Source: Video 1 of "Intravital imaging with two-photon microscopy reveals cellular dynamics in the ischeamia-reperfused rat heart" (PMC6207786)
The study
The authors build a suction stabiliser for the surface of the beating heart and use two-photon microscopy to film the left ventricle wall of living, anaesthetised, ventilated rats with the chest opened, both in normal hearts and in hearts made ischaemic and then reperfused.

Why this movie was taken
It is the long-term recording of a normal beating heart, without ischaemia. The rat is a transgenic Lewis rat expressing GFP ubiquitously (CAG promoter); green is GFP, which labels the cardiomyocytes. The supplement indicates that no stain was given and that excitation was at 840 nm. It is a single panel of the anterior left ventricle wall. The same field was imaged every 30 min for about 5 h, at 15 frames/s within each recording, so the movie is probably short bursts joined together, with jumps in the printed clock (Acq. Time, h:min:s). No scale bar is visible in the first and last frames; the related figure has a 100 µm bar.

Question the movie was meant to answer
What happens to the imaged field, its movement and its GFP signal over hours of repeated imaging of a beating heart?

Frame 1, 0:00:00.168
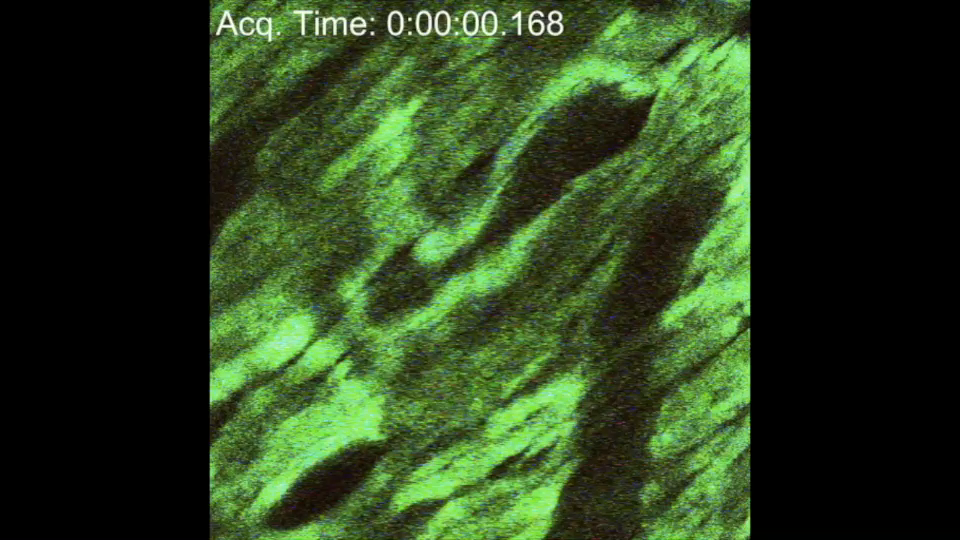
The left ventricle wall is built from cardiomyocytes bundled side by side, with capillaries and larger vessels threaded between them. Normally, each electrical impulse spreads from cell to cell through gap junctions and releases calcium inside the cells; the sarcomeres shorten, then relax as calcium is pumped back. Coronary flow supplies the oxygen this cycle needs. In this rat, GFP made by the cells themselves reports where cytoplasm is, not calcium or contraction, so beating can show only as tissue displacement. The experiment asks whether this wall keeps its structure, motion and GFP signal through hours of suction-stabilised, repeated laser imaging without ischaemia.

At the start, the myocardium looks intact: GFP-filled cardiomyocytes lie in roughly parallel, oblique bundles, with no obvious rupture or swelling. Their brightness differs from cell to cell, probably from uneven transgene expression and depth. The broad GFP-poor spaces, one of them rimmed by brighter tissue, are probably vessel lumens, since plasma is unlabelled, though gaps between bundles could look similar. Edges stay continuous although a rat heart typically completes a beat in only a few such frames, so the stabiliser is probably holding the tissue well or this is a quieter phase; one frame cannot show which.

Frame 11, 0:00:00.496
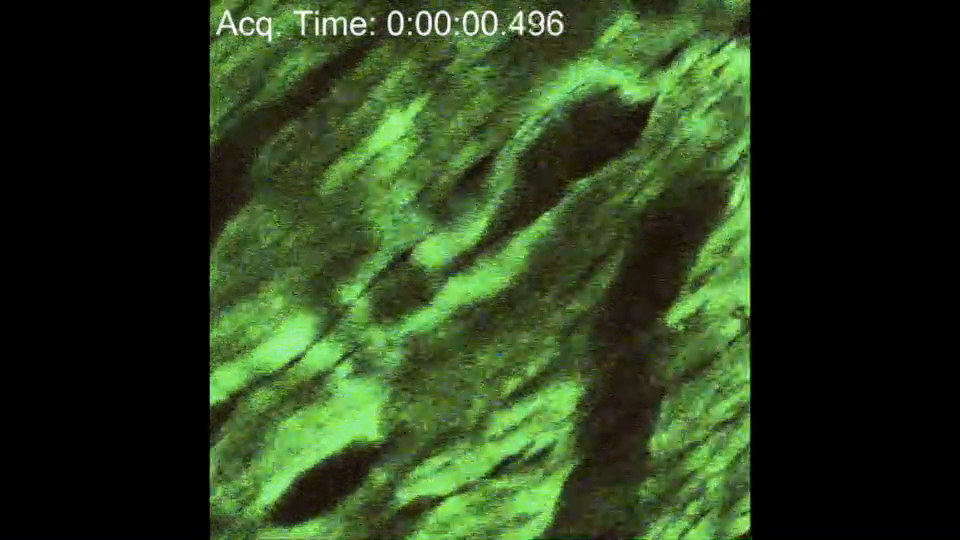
The wall has probably passed through one or two heartbeats in this third of a second, if the rat's rate is typical for anaesthesia, yet the myocardium lies almost where it was. The same cardiomyocyte bundles and GFP-poor spaces are recognisable and have moved only by a small fraction of a bundle's width. Two snapshots cannot show how far the tissue travelled between them, so this means it came back close to the same position, not that it stayed still.

The shift is uneven. The dim strands between the two large GFP-poor spaces have changed pattern, and the space at the opposite edge of the field is better defined, while the bright bundles barely alter. Sarcomere shortening or breathing probably tilts the wall slightly through the thin optical section, exposing different depths. Real vessel widening is possible but unsupported, because the large spaces keep much the same width. Differences in image noise make small brightness changes unreliable as GFP changes.

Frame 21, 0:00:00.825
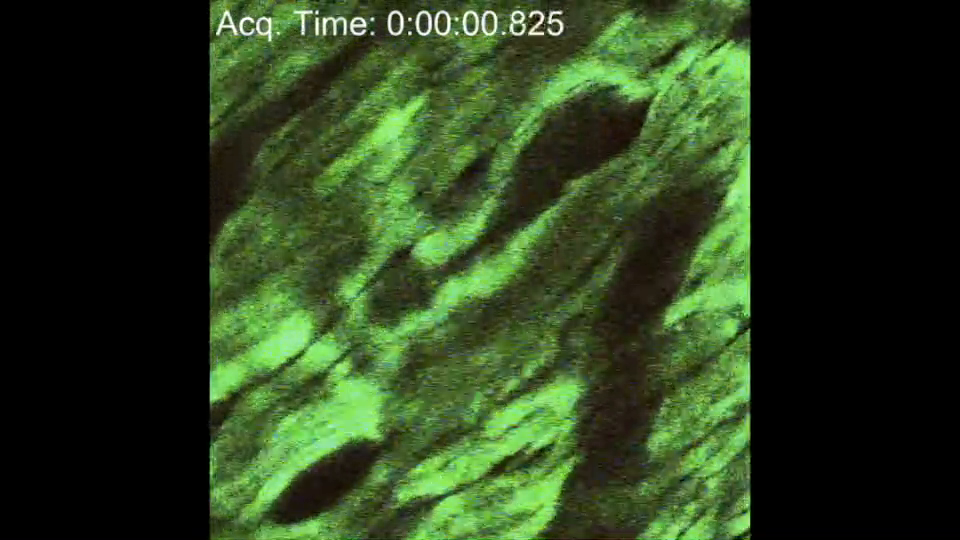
The wall has probably gone through another beat or so, and the myocardium again lies close to where it was, so its return near the same position now holds across three snapshots. The bright bundles and the rimmed space hardly differ, while tissue beside the other large GFP-poor space has changed: GFP-filled cytoplasm now encroaches on its tapering end, and nearby cardiomyocytes show finer strands separated by a sharp GFP-poor cleft, either a capillary or a gap between cells. The space at the opposite edge of the field also looks narrower along part of its length.

Contracting muscle does squeeze intramural vessels, so brief compression is possible. But the rimmed space and the small oval one keep their outlines, which favours a slight tilt or depth shift bringing other cells into the optical section. Without an ECG, the cardiac phase is unknown. A local gain in brightness this fast is too quick for new GFP synthesis; different cytoplasm in focus explains it better.

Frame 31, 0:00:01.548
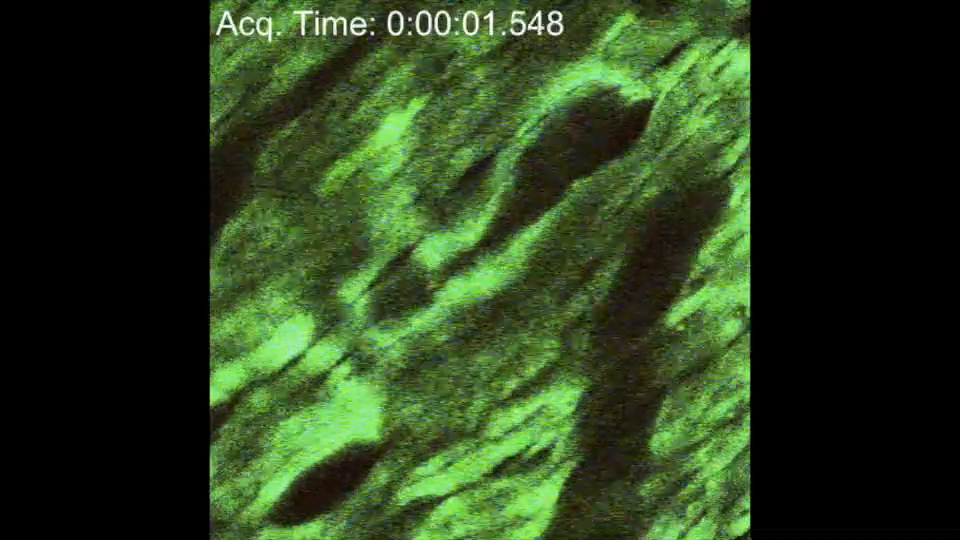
The wall has probably gone through several more beats, and part of the change seen earlier has now reversed. The tapering end of the large unrimmed GFP-poor space, which cytoplasm had encroached on, is open again with a broader, blunter outline, and the sharp cleft in the neighbouring cardiomyocytes has faded. About 0.4 s into this interval the tissue had returned to its very first arrangement; now it has returned to that of the second snapshot. Each return came about 1.05 s after the position it repeats.

These returns support reversible motion, not damage or lasting swelling. If the space is a vessel, it could be refilling as the muscle around it relaxes. However, the cardiomyocytes along its far side also change from a nearly continuous bright sheet to separate strands, while the rimmed space and small oval one hold their outlines. A local tilt or depth shift, driven by contraction or ventilation, therefore remains the likelier main cause; these snapshots are too sparse to assign a rhythm.

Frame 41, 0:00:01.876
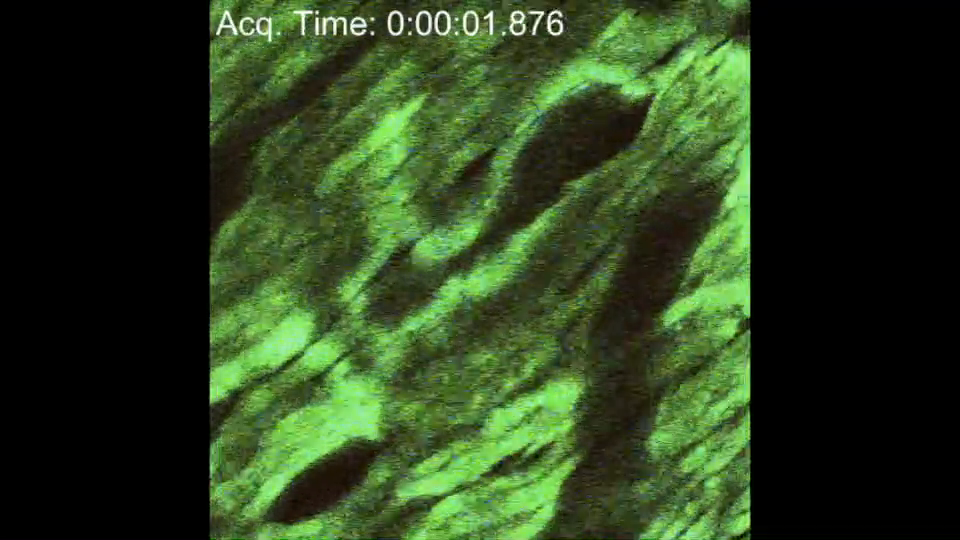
The wall has swung back towards the arrangement seen about a second earlier, so its tissue seems to move between recurring positions rather than drift. Cardiomyocyte cytoplasm again borders a narrower, tapering end of the unrimmed GFP-poor space. A narrow cleft again separates strands in the strip between the two large spaces, and the cells on the far side once more form a nearly continuous bright sheet.

These changes return together, while the rimmed and small oval spaces largely keep their outlines. That favours one local movement carrying different cell layers through the optical section over independent constriction of a vessel, though muscle squeezing a soft-walled vessel could contribute. Ventilation is a plausible driver because anaesthetised rats are often given about one breath per second, but the much faster heartbeat could produce the same match in sparse snapshots. The repeated brightening probably reflects which cells are in focus, not GFP made or lost.

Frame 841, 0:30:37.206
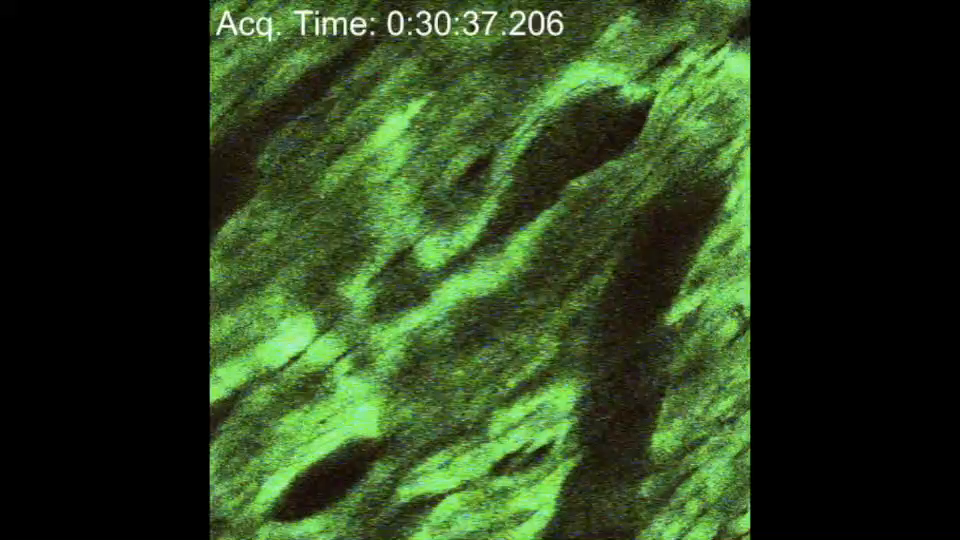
The wall has kept its architecture through half an hour of work, probably 6,000-10,000 heartbeats if it beats 3.5-5.5 times a second, as hearts in other recordings from this study do. Each cardiomyocyte bundle and GFP-poor space can still be matched to its first position, so neither suction nor beating has visibly torn this muscle. GFP has not dimmed overall, so bleaching or widespread leakage of cytoplasm is not evident, although signal alone cannot prove normal metabolism or contraction.

The tissue moves through a wider range of positions in this recording. For its first several seconds the oval space was about a third smaller than at the start, a second small space opened beside it, and the unrimmed space was broader; then the tissue moved back almost to the original arrangement seen now. The oval space shrank while the unrimmed one widened, so a tilt or depth change explains this better than one pressure acting on all the vessels.

On the far side of the unrimmed space, the broad bright tongue of cardiomyocytes stays a thinner strand throughout, probably because the section has settled slightly. Fluid accumulation is unsupported, since the bundles are not spread apart.

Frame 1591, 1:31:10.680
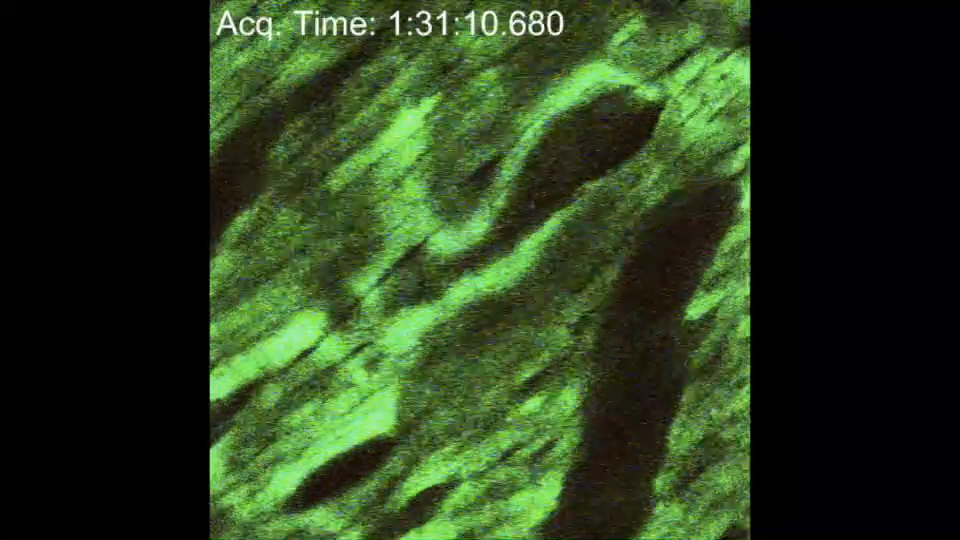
The wall has kept working for another hour, probably 12,000-20,000 more beats, without visible breakdown of its muscle. The same cardiomyocyte bundles and GFP-poor spaces persist, and the tissue still moves reversibly between recurring positions. Overall GFP signal is unchanged, so repeated imaging has caused no obvious bleaching or widespread leakage of cytoplasm.

Most differences from half an hour in belong to this motion. At this moment the unrimmed space is broad and sharp-edged, the oval space is slim, and a gap shows clearly near it; within the next two seconds the oval space is fuller and the nearby cleft wider again. The same broad arrangement had already appeared in the previous recordings, so it is not evidence of a vessel dilating. The rimmed space keeps its usual width.

The oval space narrows when the unrimmed one broadens, which favours different levels of the tissue passing through the optical section over filling of all the vessels together. These mixed, reversible changes also weaken the case for fluid accumulation.

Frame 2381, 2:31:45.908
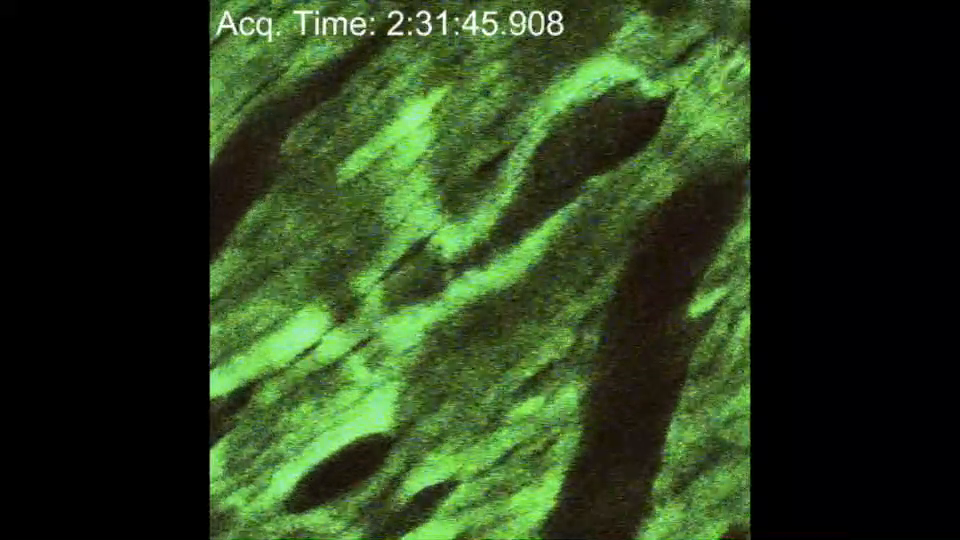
The wall has come through another hour, probably 12,000-20,000 beats, with its cardiomyocyte bundles intact and still moving reversibly. Overall GFP signal holds, so neither bleaching nor widespread membrane rupture is evident after two and a half hours, and the persistent motion fits a heart that is still beating.

A slow change now shows beneath this motion. The rimmed space is typically about a quarter narrower than an hour ago, although it still swings back to nearly its full width. The unrimmed space no longer reaches its narrowest state, and its upper end tapers on past the bright cells that used to close it off. The space at the opposite edge is about a tenth larger. The oval space has the same range of sizes as before; its plumper outline now, and the clear pocket by the rimmed space's tail, are phases of the movement.

If these spaces are vessels, one narrowing while two enlarge argues against a general loss of filling or general congestion. A slow tilt or depth change, cutting each space at a new level, is likelier, though local compression of the rimmed vessel by suction is possible.

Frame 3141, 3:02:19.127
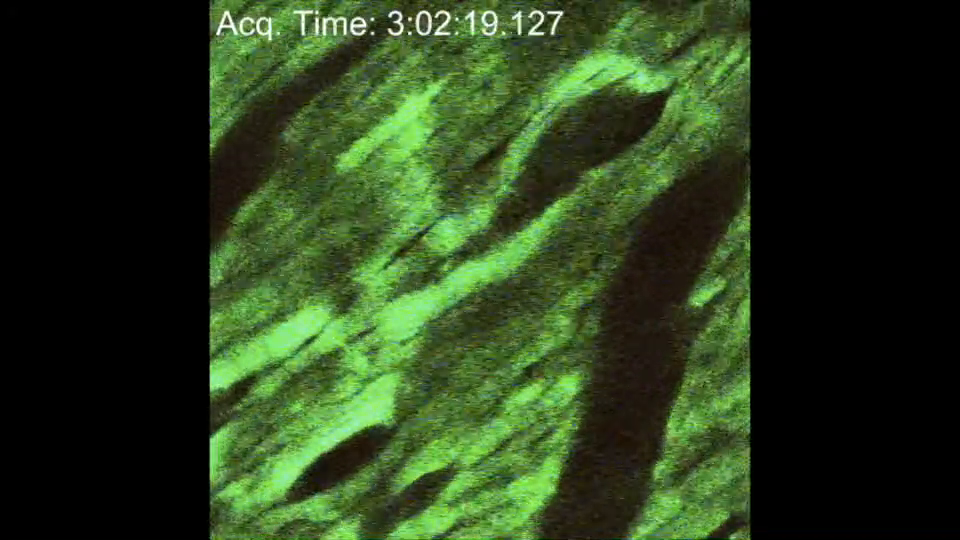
The wall has worked through another half hour, probably 6,000-10,000 beats, with no visible loss of muscle structure. The cardiomyocyte bundles persist and overall GFP signal holds, so bleaching or widespread membrane rupture is still not evident at three hours.

The rimmed space keeps narrowing. For most of this recording it is only a little over half its starting width, about a quarter narrower than half an hour ago. At this moment it has sprung open almost to its old profile, and by the next snapshot, 0.4 s later, it is narrow again. As it opens, the oval space slims and the dim pocket by its tail becomes less distinct. Spaces that change in opposite directions within one movement are better explained by a shift or tilt of the optical section than by one squeeze or pressure pulse acting on all the vessels, though local squeezing could contribute.

A fine GFP-poor cleft now runs through the bright tissue along the outer side of the rimmed space. It is probably a capillary or a boundary between cardiomyocytes brought into focus by slow settling; local fluid accumulation is possible, but neighbouring bundles have not spread apart.

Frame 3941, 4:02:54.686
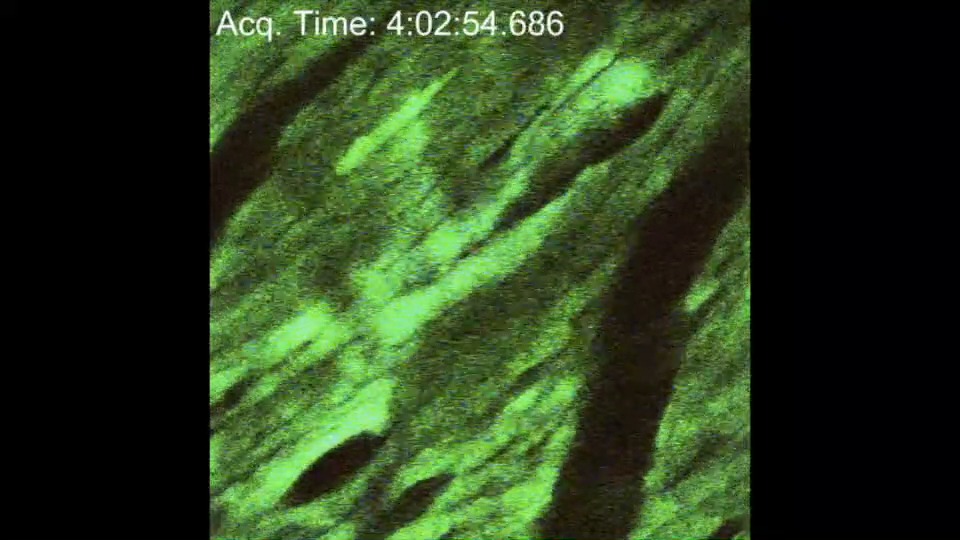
The wall is still moving after four hours, probably 12,000-20,000 beats later, but the rimmed GFP-poor space has lost about half the width it typically had an hour ago, with an intermediate width midway through that hour. It now swings between a slit, nearly pinched shut midway along its length, and a broader, dim-edged profile that returns every couple of seconds in these snapshots but reaches less than half its starting width.

Bright cytoplasm fills much of its former width on the outer side. The oval space has also shrunk by about a quarter, while the unrimmed space keeps its size. If the rimmed space is a thin-walled vein, muscle or suction could be compressing it locally; active constriction is possible for an artery. However, the oval space slims whenever the rimmed one opens, and the rimmed space opens with a soft inner border beside a broad bright patch. These fit a section that has settled near the edge of the space and is rocked across it by the wall's movement, so depth change is the likelier explanation.

The persistent cardiomyocyte bundles and steady GFP argue against general damage, bleaching or swelling.

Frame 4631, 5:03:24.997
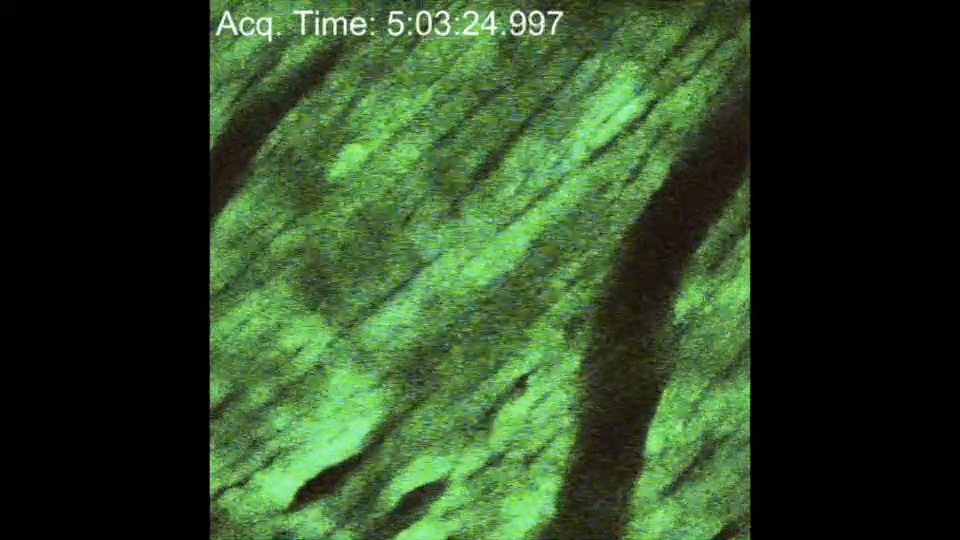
The wall's surface shows another layer after five hours, probably 12,000-20,000 beats later. Half an hour ago the rimmed space was still a slit that kept reopening; now it is a fine cleft throughout this short recording of about 2.4 s. The muscle pattern has changed with it: parallel strands occupy the former lumen and the long bright strip near the opposite edge is reduced to a patch. The larger of the paired small spaces is slimmer and both large spaces have narrowed modestly.

Shared narrowing could mean lower vessel filling, compression under suction or swelling of the muscle. Yet fine clefts remain clear between cardiomyocytes, which weakens the case for marked swelling. A section now passing beyond the edge of the rimmed space fits best; so large a change in the last half hour suggests a larger shift or refocusing, not slow settling alone.

The tissue shifts less than a tenth as far as in the previous recording. Contraction could be weaker or the wall better held, but so few snapshots could also catch similar phases of the beat. GFP is more even, with dim cells brighter, and signal rises even in GFP-poor spaces while the balance between detection channels changes. Altered detection or display therefore contributes, and GFP loss cannot be judged. No rupture is evident.

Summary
The left ventricle wall is a sheet of electrically coupled cardiomyocytes threaded with vessels. Calcium-driven shortening normally moves it at each beat, and ventilation can shift it too. Here constitutive GFP marks cytoplasm, so beating could appear only as displacement. From 0:00:00 to 0:00:01.9 the cardiomyocytes and GFP-poor spaces, probably vessel lumens, moved reversibly between recurring positions. At 0:30 and 1:31 the architecture was nearly unchanged; the differing oval and unrimmed spaces were phases of this motion. A lasting change was clear by 2:31: the rimmed space was typically a quarter narrower, little over half its starting width at 3:02 and a reopening slit at 4:02 and 4:33. By 5:03 only a fine cleft remained, the muscle pattern had changed abruptly, and much less motion was visible. Slow tilt or depth shift, then a larger shift or refocusing, fits best; compression or lower vessel filling remains possible. No tissue rupture or generalised swelling was evident.

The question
The movie answers this partly. The field stays recognisable for five hours but is not unchanged: the main bundles persist, while the rimmed space narrows from about two hours onward and is almost gone at 5:03. Reversible motion continues in every recording through 4:33, which fits sustained beating. At 5:03 the tissue shifts less than a tenth as far, but that recording lasts only 2.4 s. The movie cannot separate heartbeat from ventilation or measure contractile strength. Overall GFP signal stays within about 5% through 4:33, so no general bleaching is evident. At 5:03 the balance between detection channels changes and even GFP-poor spaces brighten, so that recording cannot be compared fairly. Depth changes prevent measuring loss per cell, and visible survival of structure does not prove normal metabolism or perfusion.

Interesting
1. The rimmed space closes while the larger unrimmed space stays open. This could mean selective compression or emptying of a vessel, but I favour a changed optical section, with moderate confidence: in the later recordings the oval space slims as the rimmed one opens, as a tilting section would produce. Z-stacks with a plasma dye at each time would separate these.

2. The tissue near the upper end of the unrimmed space switches repeatedly between states in the middle of the kymograph, then the space occupies that line persistently from 2:31. The two positions are real, but the slow rhythm is probably false: in snapshots about 0.35 s apart its period drops from more than 20 s to under 2 s between recordings, as expected when a fast beat is sampled too sparsely. A fixed ventilator rate fits poorly. Analysing every acquired frame with ECG and airway pressure, including a brief ventilation pause, would test this.

3. Neighbouring cardiomyocytes differ strongly in GFP despite a ubiquitous promoter, and many bright and dim cells keep their places until at least 4:33. Mosaic transgene expression is likely, though depth and cell thickness contribute; my confidence is moderate. Depth-corrected imaging, then GFP protein and transcript measurements in the same fixed cells, would test it.

